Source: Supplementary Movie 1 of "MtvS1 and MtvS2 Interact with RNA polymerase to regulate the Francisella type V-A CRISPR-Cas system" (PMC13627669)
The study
The authors study how the two native CRISPR-Cas systems (type II-B with Cas9, type V-A with Cas12) of the bacterium Francisella novicida U112 are regulated, using fluorescent tags on the two nucleases and live imaging.

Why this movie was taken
To follow Cas12 in the parental strain (not mutated in the regulators under study) as cells grow in a microfluidic plate. Exponentially growing cells were loaded and fresh BHI medium was flowed through for 8 h at 37 °C. Cas12 is tagged at its chromosomal locus with mCherry2. Each frame merges phase contrast (grey) with the RFP channel (magenta; Cas12-mCherry2). Three example fields play one after another, numbered 1 to 3 at lower left; the printed clock runs 0 to 480 min for an example. One image every 5 min, played at 7 frames per second. Field 13 x 13 µm; scale bar 1 µm. Contrast settings match companion Movies 2-4.

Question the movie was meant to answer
Does Cas12-mCherry2 signal depend on how crowded the cells are, and if so, how?

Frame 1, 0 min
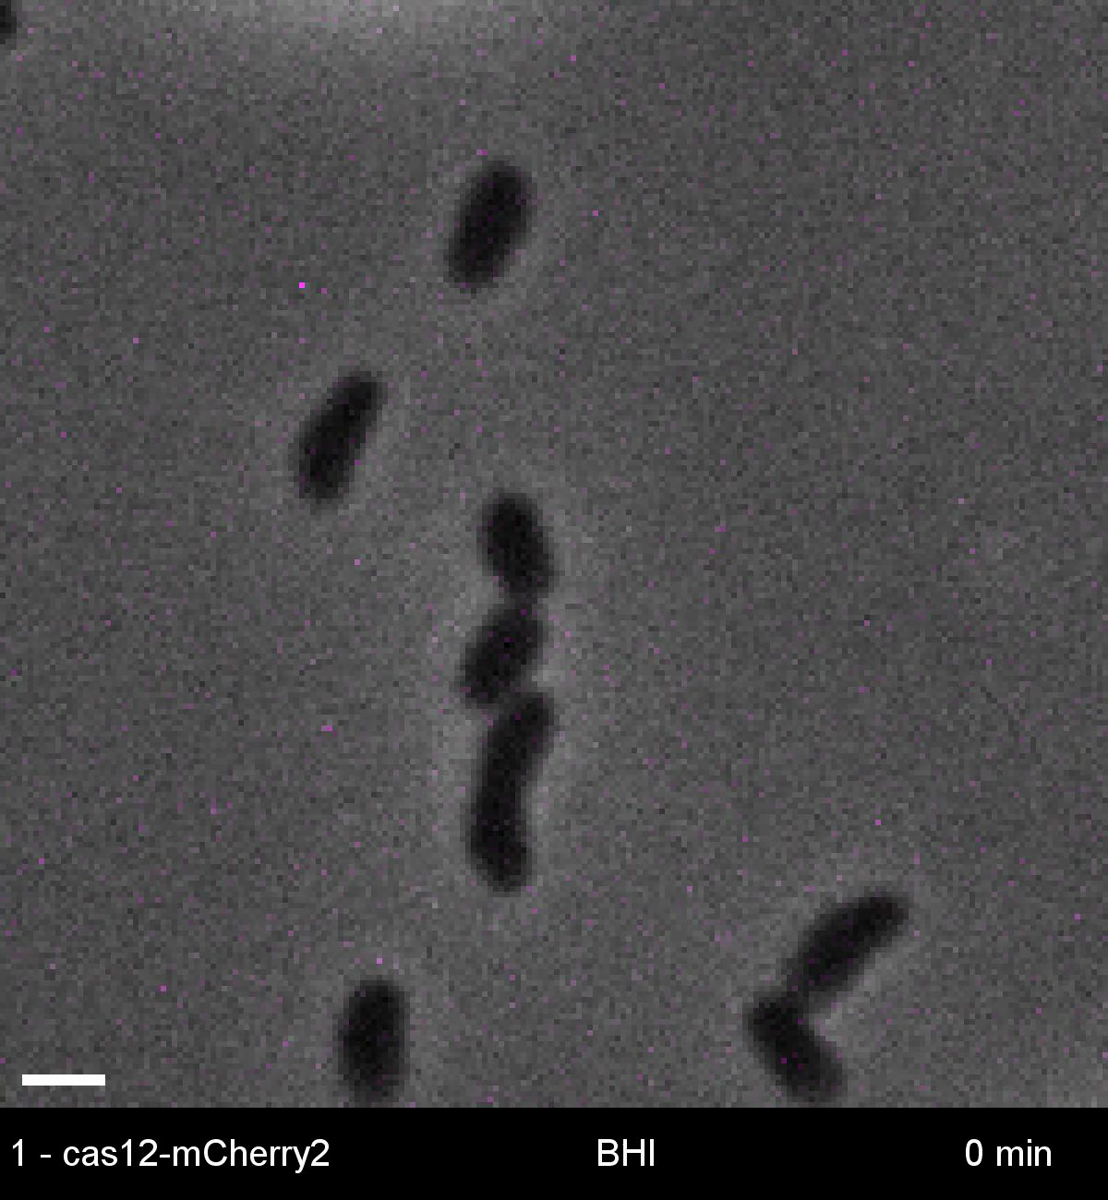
These small rods are *Francisella novicida* carrying two native CRISPR-Cas systems, and the one reported here is type V-A. Cas12 is known from other work to process its own CRISPR transcripts into guide RNAs, then use them to find and cut matching foreign DNA beside a T-rich PAM. A nuclease like this protects against phages and plasmids but costs resources and risks self-targeting, so cells might well adjust how much they keep. Because mCherry2 is fused to Cas12 at its own locus, fluorescence reports the balance between native production and loss by degradation or by dilution as cells grow, delayed by fluorophore maturation. The experiment lets a few founders multiply into crowds under flowing fresh medium, asking whether Cas12 level follows crowding while bulk nutrient depletion is limited.

At the start the population is sparse: about eight cells, mostly 1–1.5 µm long, with wide free space around them. Some touch end to end or meet in a V, and one bent rod of over 2 µm is probably close to dividing, as expected of exponentially growing cells. No cell shows Cas12-mCherry2 above background; the isolated bright pixels fall equally on empty medium, so they are noise. Cas12 is therefore below detection at this contrast, though not necessarily absent.

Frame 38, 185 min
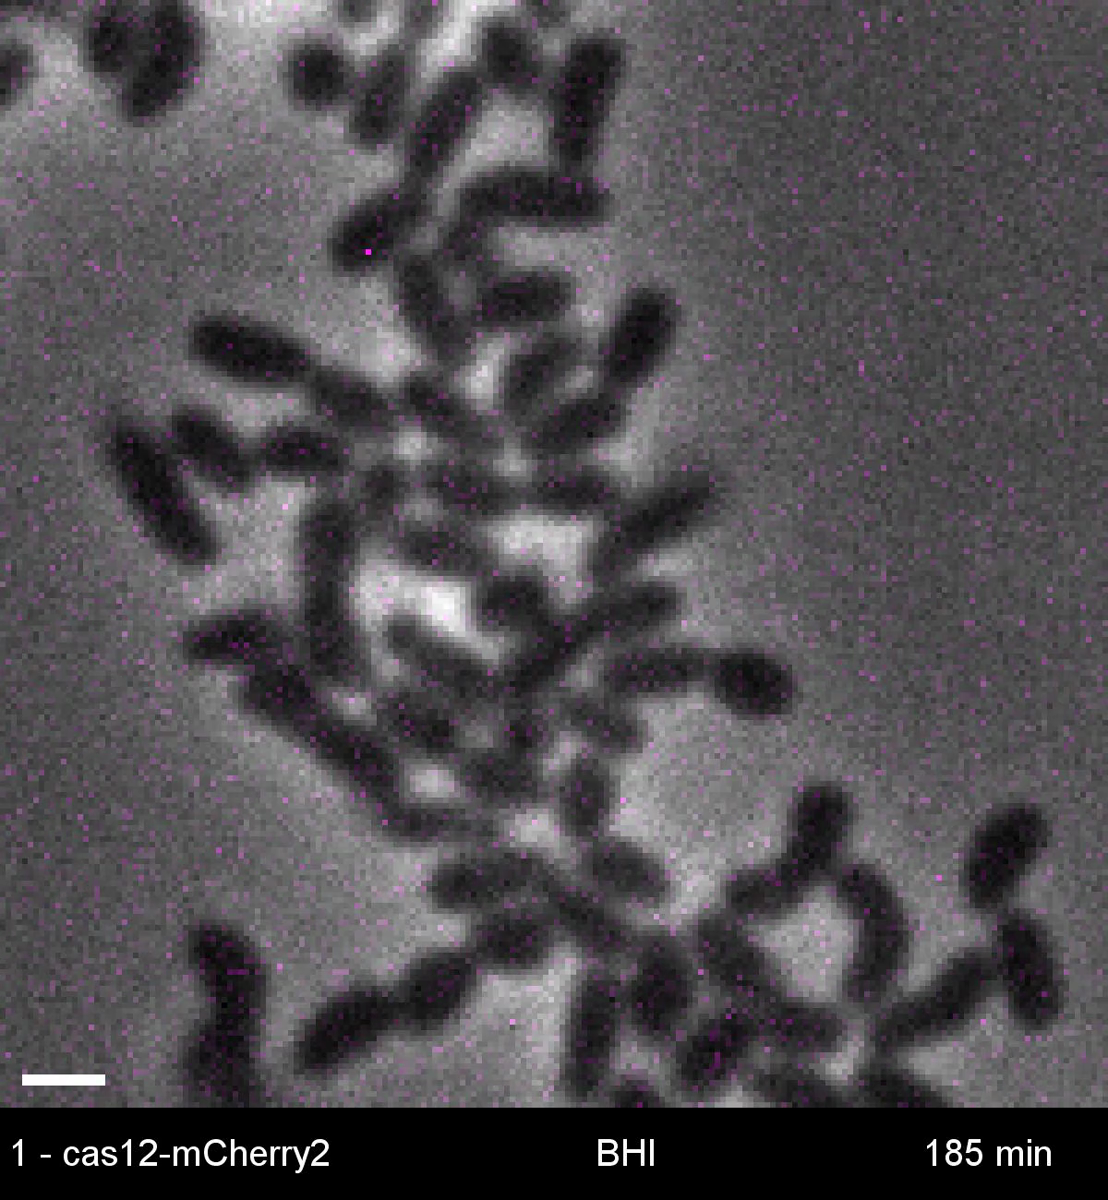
The cells have spent three hours in sustained growth without accumulating detectable Cas12. The long bent rod split into two within the first half hour, bearing out the guess that it was near division, and other rods lengthened, pinched at mid-cell and split. About eight cells have become roughly sixty, or one doubling per hour, allowing for cells crossing the field edge. Daughters often stay joined at their poles and swing into V shapes, so lineages fold into a loose, branching cluster with gaps still open between cells.

Faint mCherry2-channel speckle has increased, but it covers empty medium as much as cells, so it is background and not evidence of Cas12. At this growth rate, each doubling halves the concentration of a stable protein, so Cas12 synthesis probably remains too low to outpace dilution. Neighbour contact alone has therefore not visibly raised Cas12. If crowding matters, it probably requires denser packing or longer exposure, perhaps through a local build-up of a signal or depletion of a nutrient.

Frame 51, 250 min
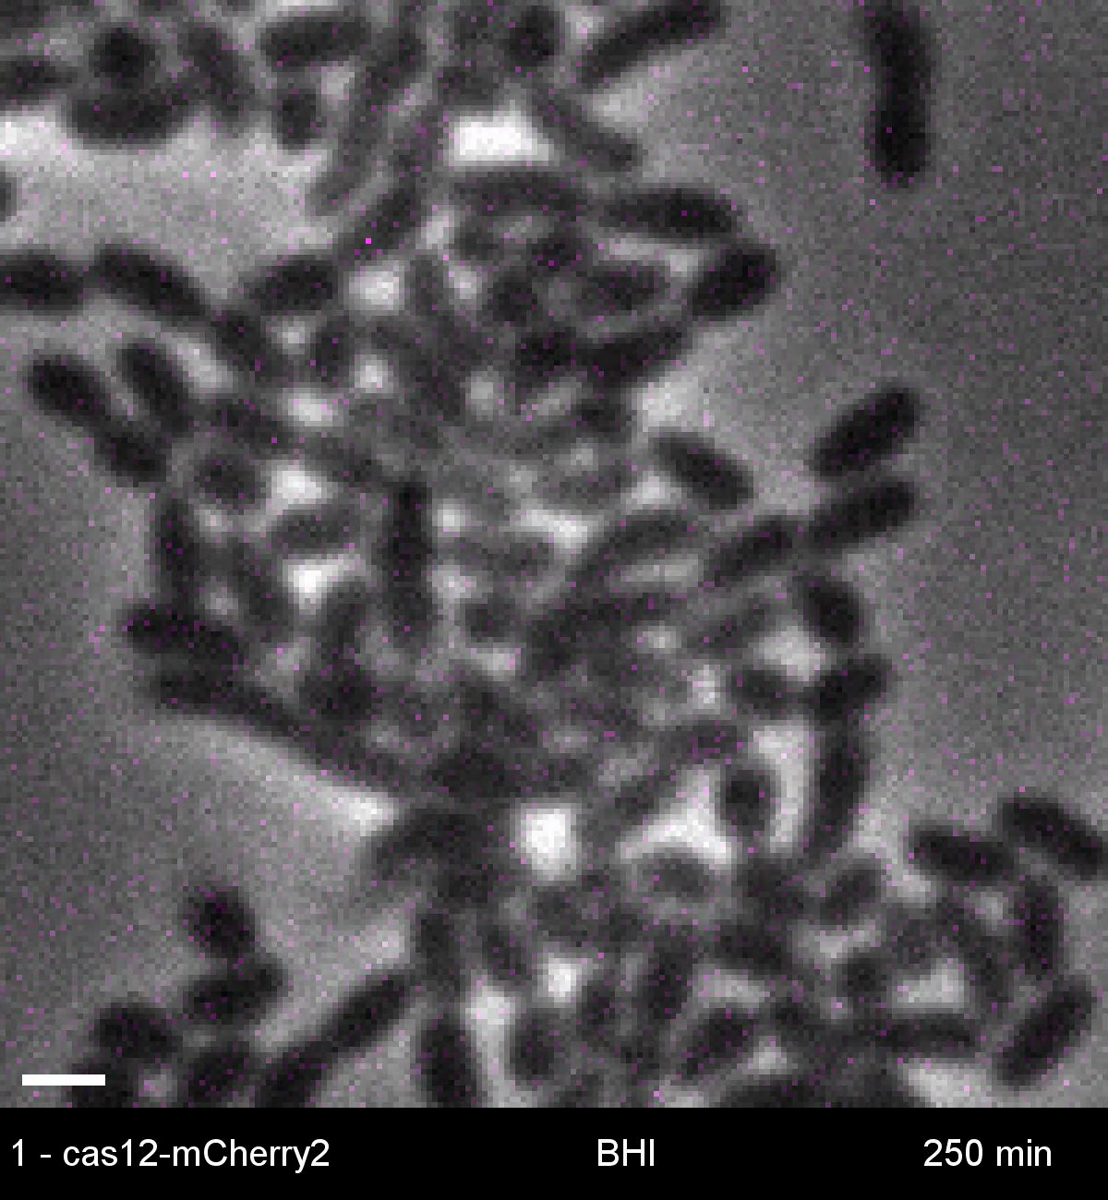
The cells keep growing and dividing at about the earlier pace, and growth is turning the loose, branching cluster into a crowded microcolony without visibly raising Cas12. The population has roughly doubled to somewhere over a hundred, though overlap makes counting uncertain. Daughters push into the remaining spaces, so the central cluster spreads outward and joins the group below it, leaving only small gaps. In the interior, rods blur and cross one another, probably because some tilt or begin to stack as elongation compresses their neighbours; the lower contrast there need not mean damage. A lone rod also appears in open medium around 240 min, probably carried in by flow.

No cell body fills with mCherry2 signal, even in the densest part, and the one bright pixel stays almost fixed while cells move past it. Contact and moderate packing are therefore still not sufficient for detectable Cas12. Continued division argues against severe nutrient limitation and keeps diluting the protein. Any crowding response may need tighter or longer confinement, or slower growth.

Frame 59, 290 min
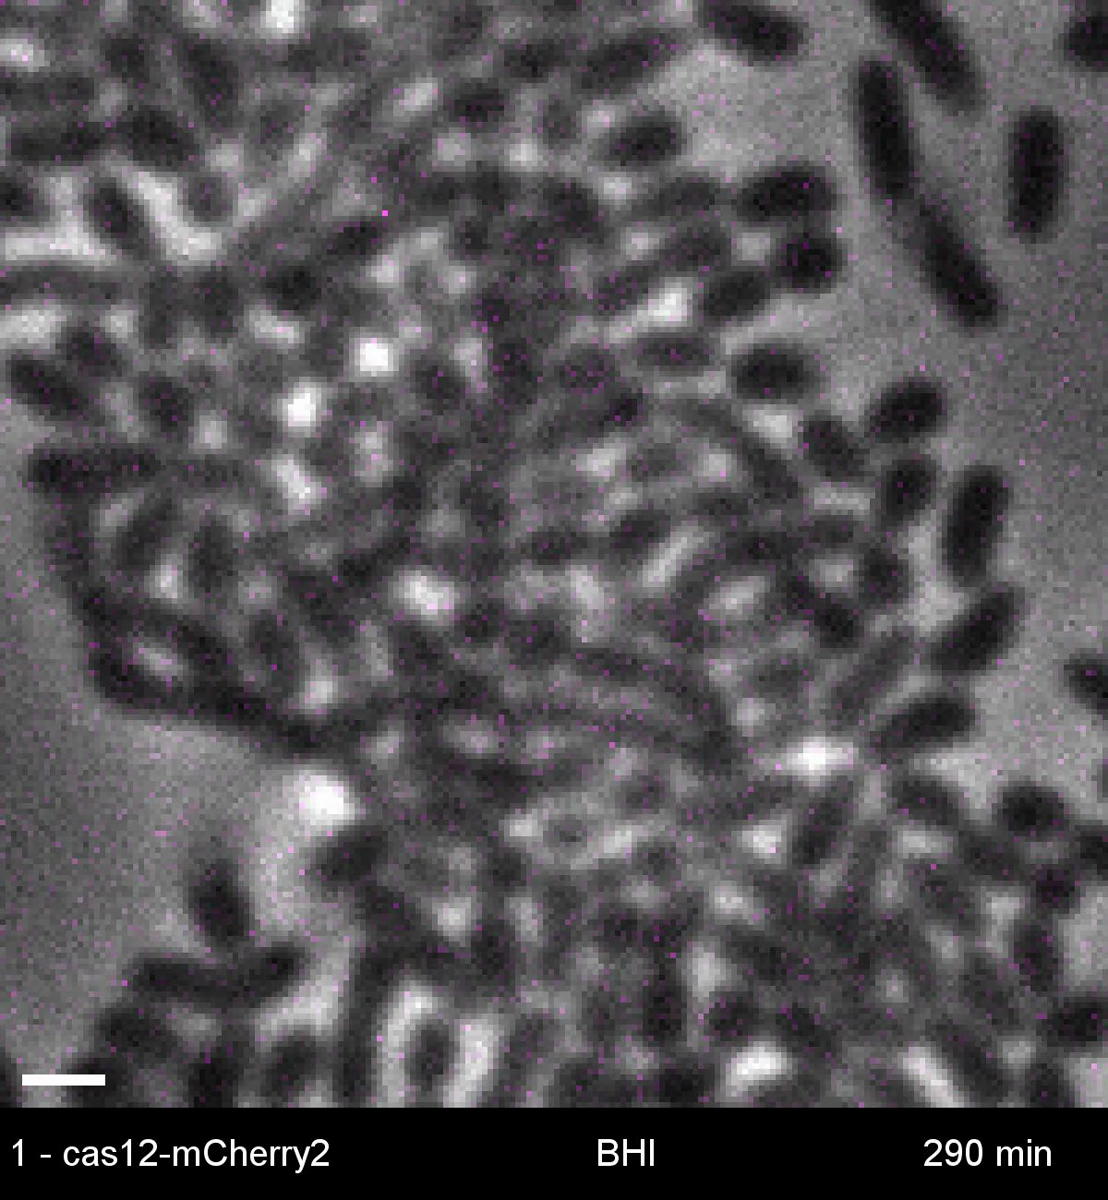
Growth has now joined neighbouring groups into one nearly continuous microcolony. Rods elongating and dividing inside it close the channel to the upper group and the gaps to the lower one, while its free flank advances about a micrometre into open medium. This fits continued growth close to the earlier pace, although overlap prevents a reliable count. Interior cells are increasingly short, blurred or crossed, probably because many tilt or stack as lateral space runs out. Rim cells stay distinct. Outside, the long isolated rod separates into two by about 270 min; other rods appear nearby too abruptly to be its progeny, so flow probably brought them in.

Faint Cas12-mCherry2-channel speckle is perhaps slightly denser over the packed interior, but no cell body is clearly filled. That could be the first weak Cas12 accumulation, or summed autofluorescence from overlapping cells. Only a signal that keeps rising in packed cells while staying low in rim and isolated cells would support a crowding response.

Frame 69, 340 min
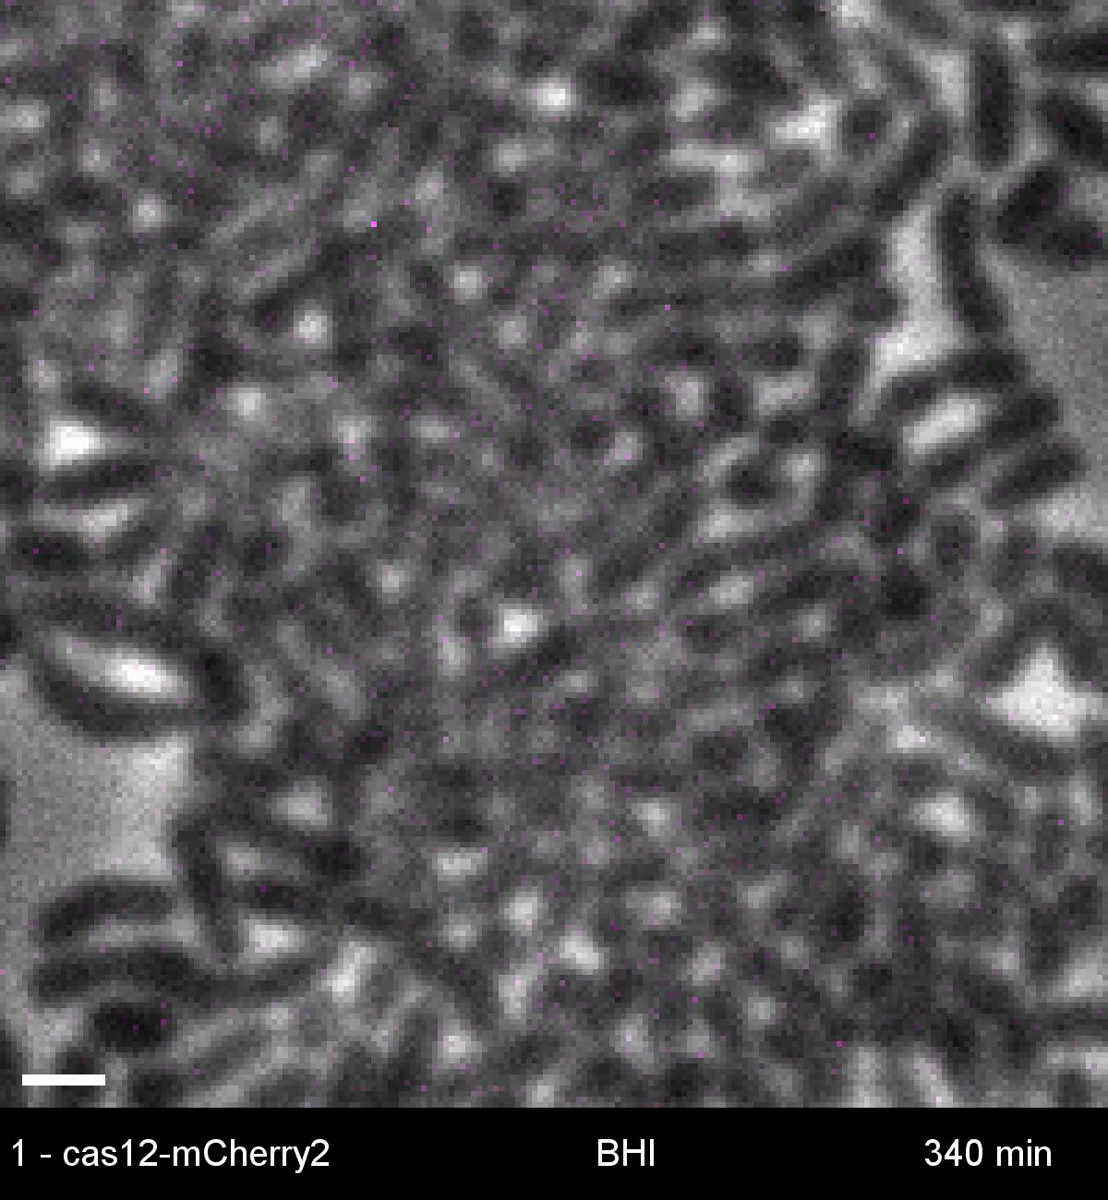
The microcolony is filling its last free space by growth, still without clear Cas12 accumulation. Rods elongating inside it push both flanks outward: one front advances until it meets the formerly isolated rods, and the pocket of medium on the opposite flank shrinks to a small bay. There, the chain of rods lining the edge breaks apart by about 305 min. Two rods beside it lengthen and bow around a slit of medium, as expected when elongating cells are pinned by neighbours. The interior is now an almost continuous mesh of short or blurred profiles, suggesting more tilting and stacking.

The mCherry2-channel speckle falls by more than half between 300 and 315 min, over open medium as well as cells, so this is a drop in background and neither a loss of Cas12 nor an effect of packing. What remains lies mostly over dense cells, and this small excess stays flat from 310 to 340 min. Autofluorescence summed from overlapping cells, or a steady trace of Cas12, could explain it; a crowding response should instead keep climbing. Close packing, at least for this long, has therefore not visibly raised Cas12. Synthesis may still be too slow to outpace growth dilution, or any response may need longer confinement or slower growth.

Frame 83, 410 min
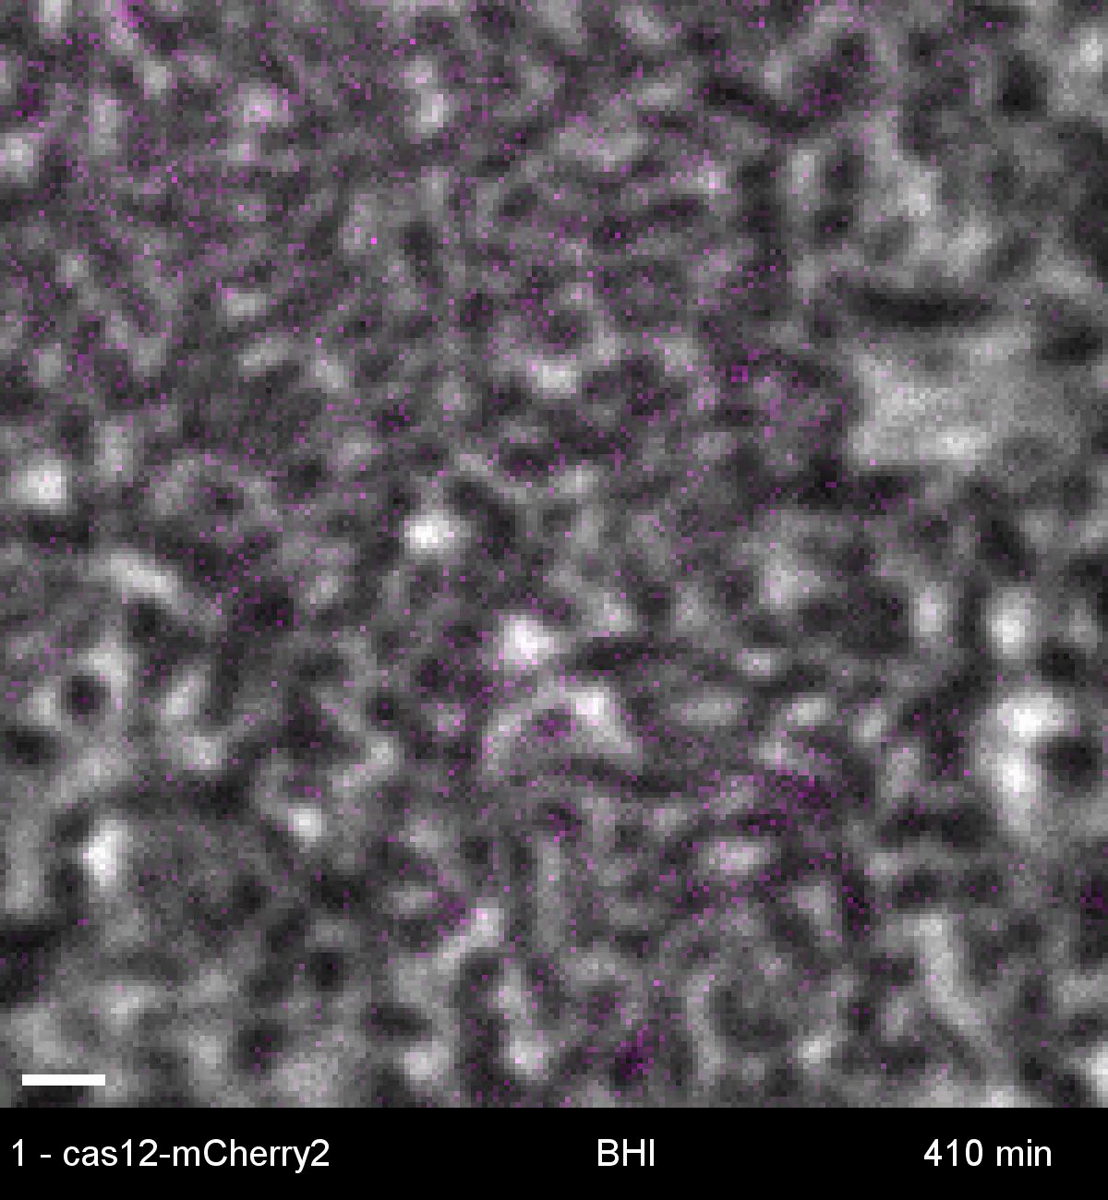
Cas12 is now probably accumulating in the packed population, its first credible rise. Growth closes the bay of medium by about 375 min and nearly fills the opposite pocket by 385 min. Cas12-mCherry2 signal over dense cells leaves its flat level at about 350–360 min, is faintly visible from about 365–375 min, and by 410 min is four to five times its 345 min level. Unlike the earlier speckle, it keeps rising and gathers in patches over dense cells, while a pale, apparently cell-poor area that opens by 400 min stays much dimmer. The signal remains weak and uneven, and few individual cells can be resolved.

From about 380 min the cells also shift much less than they did before, so they may be jammed, growing more slowly, or both. The signal starts climbing some 20–30 min before they settle, and fluorophore maturation would put synthesis earlier still, so visible jamming is probably not the first trigger, although growth could already have been slowing. Slower growth would reduce dilution and let Cas12 build up, but crowding could also raise its synthesis through a local signal or nutrient or oxygen shortage. Deeper stacking could add fluorescence along the light path, so this supports a late crowding response without identifying its trigger.

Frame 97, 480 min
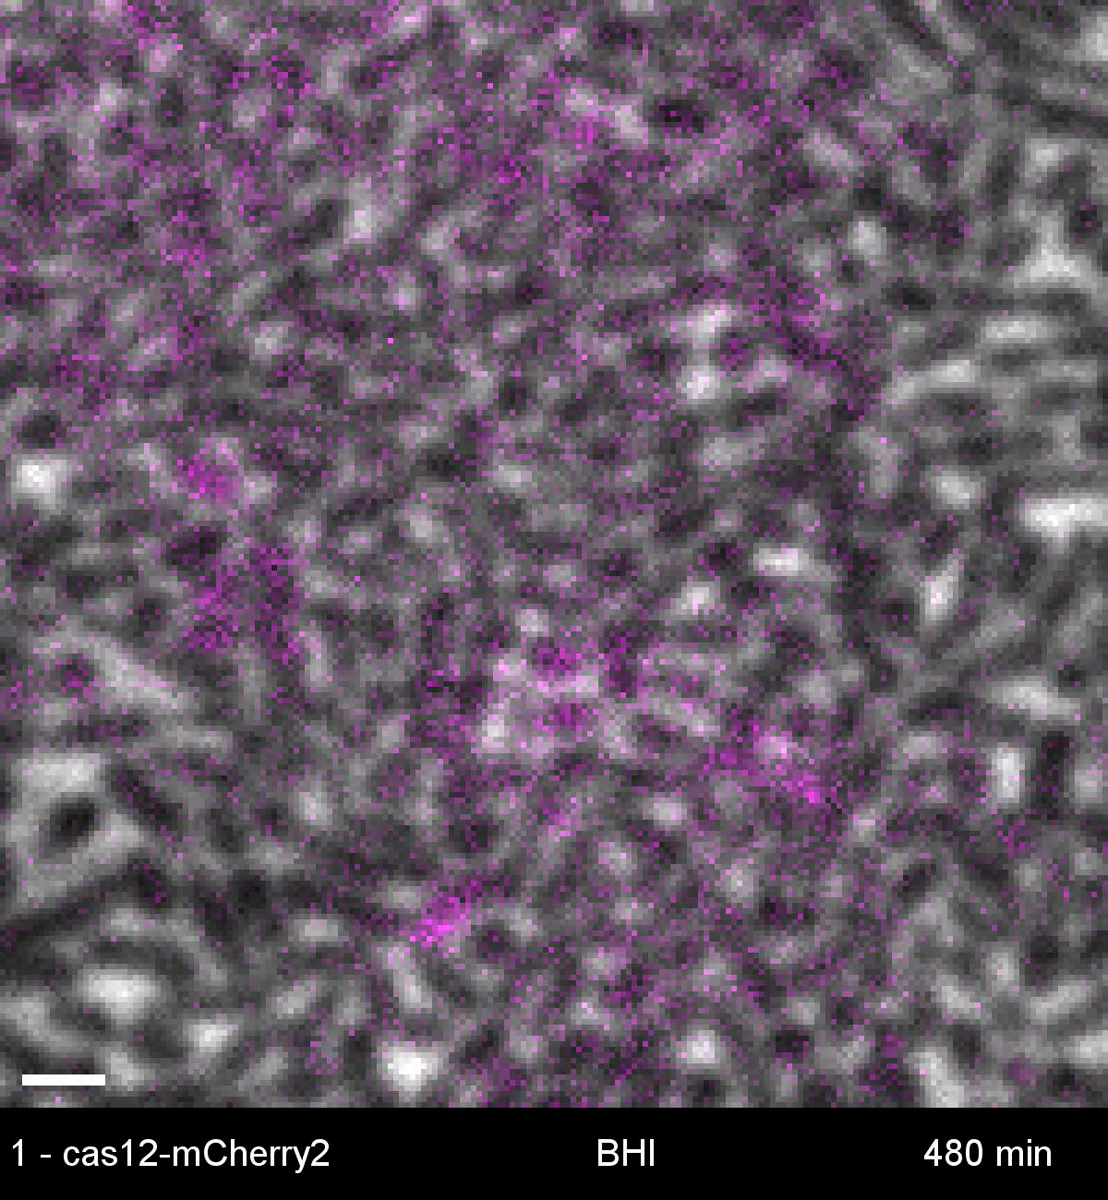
Cas12 keeps accumulating in the packed population, which strengthens the case for a late crowding response. Cas12-mCherry2 signal rises steadily through 480 min. Its brightest patches, each about one or a few cells across, stay near the same slowly shifting cells and intensify, so they are not noise. Packing there changes little, favouring more Cas12 per cell, although vertical stacking could still contribute.

The response is uneven. Rods fill the pale area between about 420 and 455 min, yet they and the neighbouring flank stay dim, so having cells present is not enough. That flank rearranges until about 445 min, then largely settles, so the earlier jamming was only partial. Its cells were confined later and may lag through continued dilution or fluorophore maturation.

Slower growth, a local signal or nutrient and oxygen shortage could each drive the rise. In some other bacteria, quorum sensing raises CRISPR-Cas expression at high density, when phage spread is likelier; whether that applies here is unknown.

